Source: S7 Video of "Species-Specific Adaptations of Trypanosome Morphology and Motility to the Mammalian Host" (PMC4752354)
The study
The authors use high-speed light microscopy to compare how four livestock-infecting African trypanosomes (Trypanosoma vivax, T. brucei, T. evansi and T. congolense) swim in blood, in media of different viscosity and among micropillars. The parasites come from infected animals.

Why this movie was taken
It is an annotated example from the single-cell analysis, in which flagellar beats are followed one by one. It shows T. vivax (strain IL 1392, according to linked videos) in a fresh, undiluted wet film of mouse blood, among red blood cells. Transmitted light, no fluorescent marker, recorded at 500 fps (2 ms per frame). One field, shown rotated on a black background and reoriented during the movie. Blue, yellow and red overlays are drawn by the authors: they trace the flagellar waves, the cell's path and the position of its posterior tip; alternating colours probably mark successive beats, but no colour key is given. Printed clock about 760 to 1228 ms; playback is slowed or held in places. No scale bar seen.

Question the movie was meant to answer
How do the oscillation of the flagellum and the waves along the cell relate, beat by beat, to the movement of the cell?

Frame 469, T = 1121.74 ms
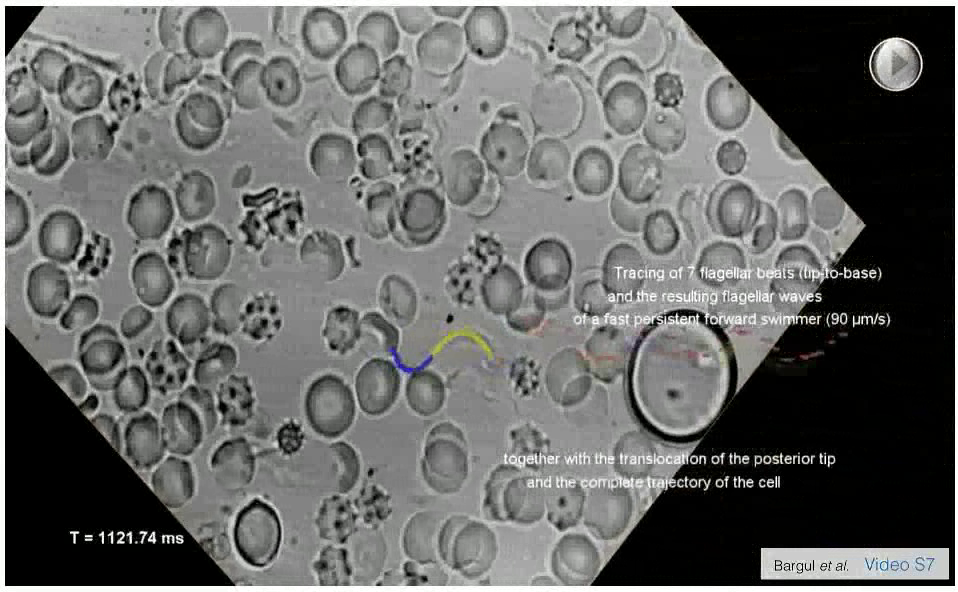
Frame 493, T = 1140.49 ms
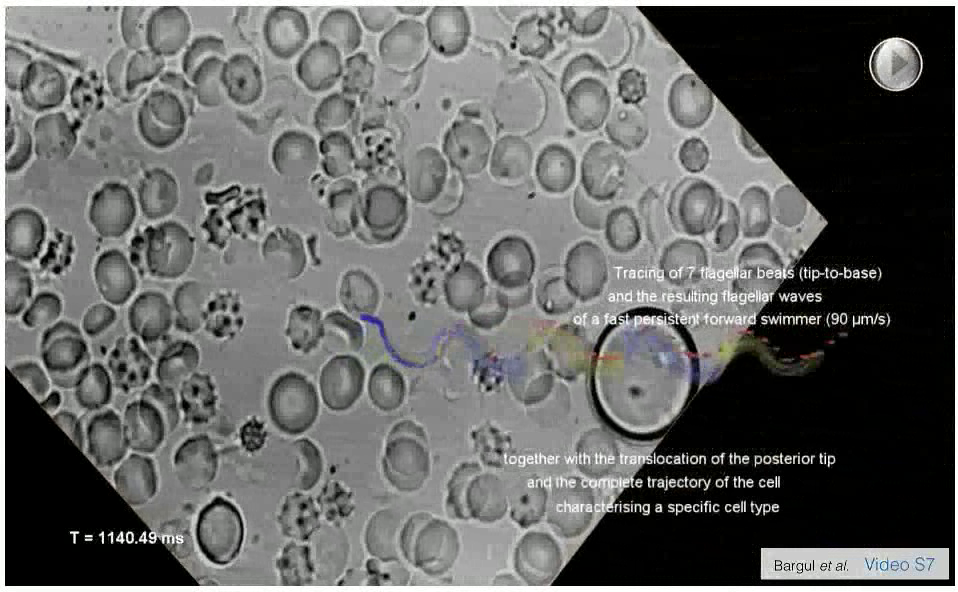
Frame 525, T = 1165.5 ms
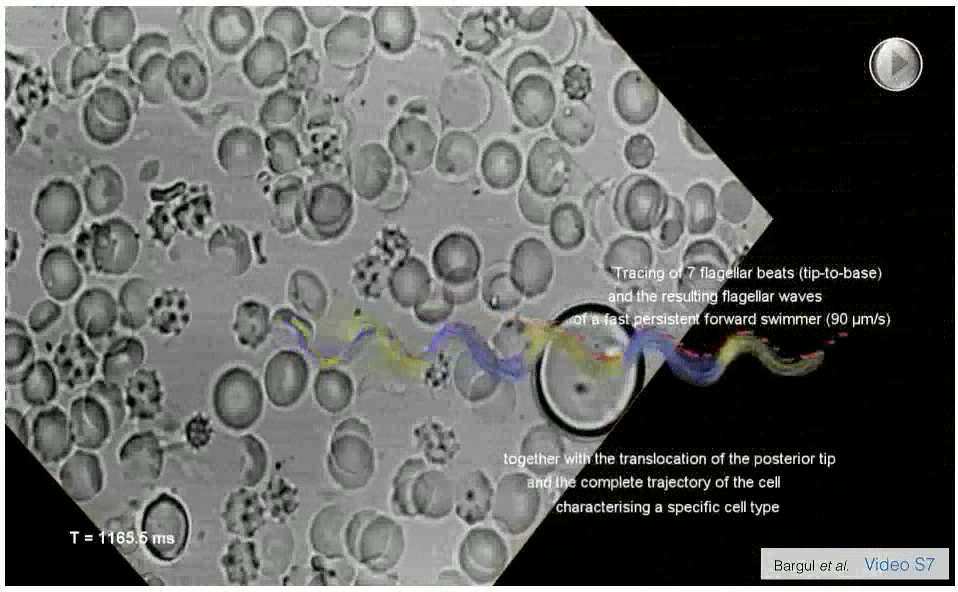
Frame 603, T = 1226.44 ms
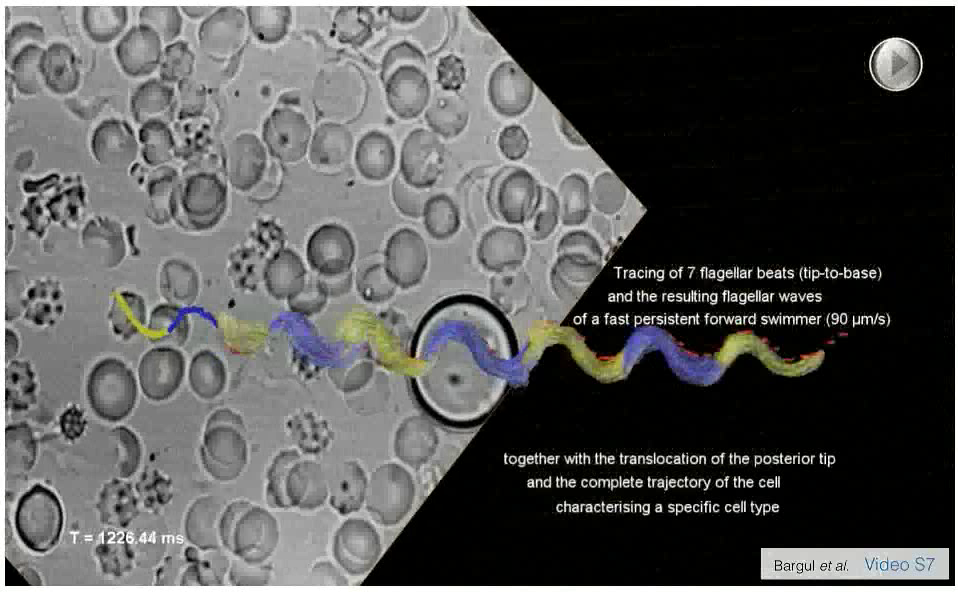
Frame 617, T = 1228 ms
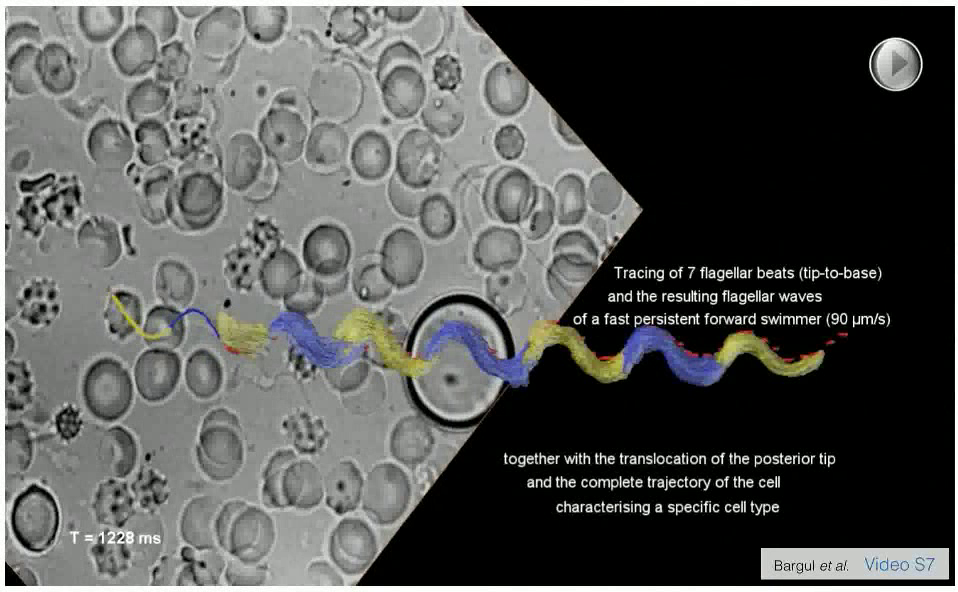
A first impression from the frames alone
One beat starts early, about 29 ms instead of about 36 ms after the last, as the tip meets a red cell; the next interval is slightly long. Seen: the traced beats start near 998, 1036, 1071, 1108, 1144, 1173 and 1211 ms, giving intervals of about 38, 35, 37, 36, 29 and 38 ms. The short interval is the one in which the tip bends along the rim of the folded cell and gains little. Inference: contact may force curvature on the tip and trigger the opposite bend sooner. That would fit models in which curvature or load switches dynein activity, so the obstacle would reset the beat phase while the oscillator then returns to its period. Against this: it is a single event, the trace is drawn by the authors, and native timing is 2 ms per frame. In the untraced showing, mid-body arches near 924-930 and 962 ms still look about 32-38 ms apart, so the early start may be a tracing artefact or may be absorbed along the body.

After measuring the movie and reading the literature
Early beat at a red cell: likely scatter
A fast-swimming blood parasite stalls for one flagellar beat when its tip hits a red blood cell; the paper already reports and plots that beat, and its slightly short timing is one event within that cell's usual beat-to-beat scatter, with the tip hidden at the time.

A slim Trypanosoma vivax swims through mouse blood, pulled by waves that start at its flagellar tip. The first reader saw one traced beat follow the last by about 29 ms instead of 36, as the tip met a folded red cell, and asked whether contact had reset the beat.

Two decisive tests could not be done. Tip curvature at that onset cannot be measured, because the trace there is a faint arc inside the red cell's outline. A body-frame period could not be obtained, since moving-frame matching failed.

The traced interval itself is there, once, in one cell: colour changes near 1145, 1173 and 1211 ms. The movie shows one clip twice, so the untraced beats the reader compared are the same beats.

The same cell appears untraced and for longer in S8. Registration (r=0.97) places the clip at about 320-551 ms, where the traced onsets match beats 10-16 of Fig 6A within about 7 ms. The short beat is beat 14, plotted at zero speed and about 33 Hz, with the next two at about 26 Hz. The authors describe it: the tip hit an erythrocyte, the cell stopped for 30 ms, beating continued, and frequency did not change. Fig 4A shows this cell's ordinary beat, not the contact.

Read from Fig 6A, beats after the first two average 34.8 ms, SD 3.6. Beat 14 is 1.4 SD short, and 4 of 34 beats are this short, three of them while the cell was moving well. It is, however, tied for shortest, and long beats follow.

Without the trace, the body wave around the stop repeats after 35-37 and then 37.5-40 ms. Automatic crests mostly give 33-43 ms, but one of seven positions gives 30 ms. The method follows the plotted beat durations only loosely (r=0.41-0.60) and misses other short beats. It therefore gives the early beat no support and does not exclude it.

In 2 other stalls described in the paper, no clearly shortened beat is plotted. A third near-zero-speed beat, Fig 6C beat 37, is followed by a longer one, though no contact is described.

What is seen is a reported stall with a beat at the short edge of normal scatter and a hidden onset. That contact caused the shortness, and how, is untested. Flagellar beat noise is already known in Chlamydomonas. I put ordinary scatter and scoring at about 80%, and a real tip phase shift at 7-10%, for this one event only.

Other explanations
(1) Contact forces an early tip bend (curvature or load switching), about 10%. For: the short beat coincides with the halt; long beats follow; one 30 ms body interval. Against: 3 of the 4 equally short beats (3, 5, 22) occur at plotted speeds of about 75-105 um/s; the slowest beat (beat 2, 52 ms) is also in a low-speed stretch; 0 of 2 other described stalls show it. Mechanism untested.
(2) The authors' onset is a few ms early because the tip was hidden, about 30% as a contributor (overlaps with the best explanation). For: a check. Against: Fig 6A and S7 agree, but probably come from the same scoring (inference).
(3) Projection of a rotating cell shifts the apparent onset, about 15% as a contributor. The paper names rotation as a source of fluctuation in 2-D speed; not tested.
(4) Clock or playback artefact, under 3%: the pan rate is steady through the event and S7 maps almost linearly onto S8.

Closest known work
PMC4752354 (source, opened): same cell, same beat; concludes frequency is unchanged. Left as new: only the unproven suggestion that about 5 ms of phase is gained at the tip.
PMC3499580 (opened as passages): T. brucei among pillars, regular 18.3 +/- 2.5 Hz beats during contact; no single-beat phase at contact in the passages read.
PMC7616081 (opened as passages): Chlamydomonas inter-beat intervals are noisy and beating recovers from fluid impulses; nearest result on beat noise, but a different organism and fluid forcing, not contact.
PMC4924999 and PMC10063217 (abstracts only): curvature-control theory; the abstract openings seen do not mention trypanosomes or obstacles.

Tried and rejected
Similarity registration of S7 to S8 failed (r=0.41); affine worked (r=0.97). Lateral-centroid map too noisy. First period search allowed too little shift; a wider one locked on the lab-frame wave. The moving-frame version crashed, was rerun on review, and is uninformative: match about 0.1, periods spread 20-53 ms. Overlay colour thresholds lose the faint trace at about 1164-1195 ms, so the sixth onset was read by eye. My first statement that no interval near 29 ms occurs in the body wave was too strong: one of seven positions gives 30 ms. In Fig 6C, beat 37 (near-zero speed) is followed by a longer beat 38, about 14 then 10 Hz by eye; no contact is described for it, so it was not counted, but it leans against my reading. In Fig 6B the beat after the stall is also slightly longer by eye, and zero-speed beat 40 is long, not short.

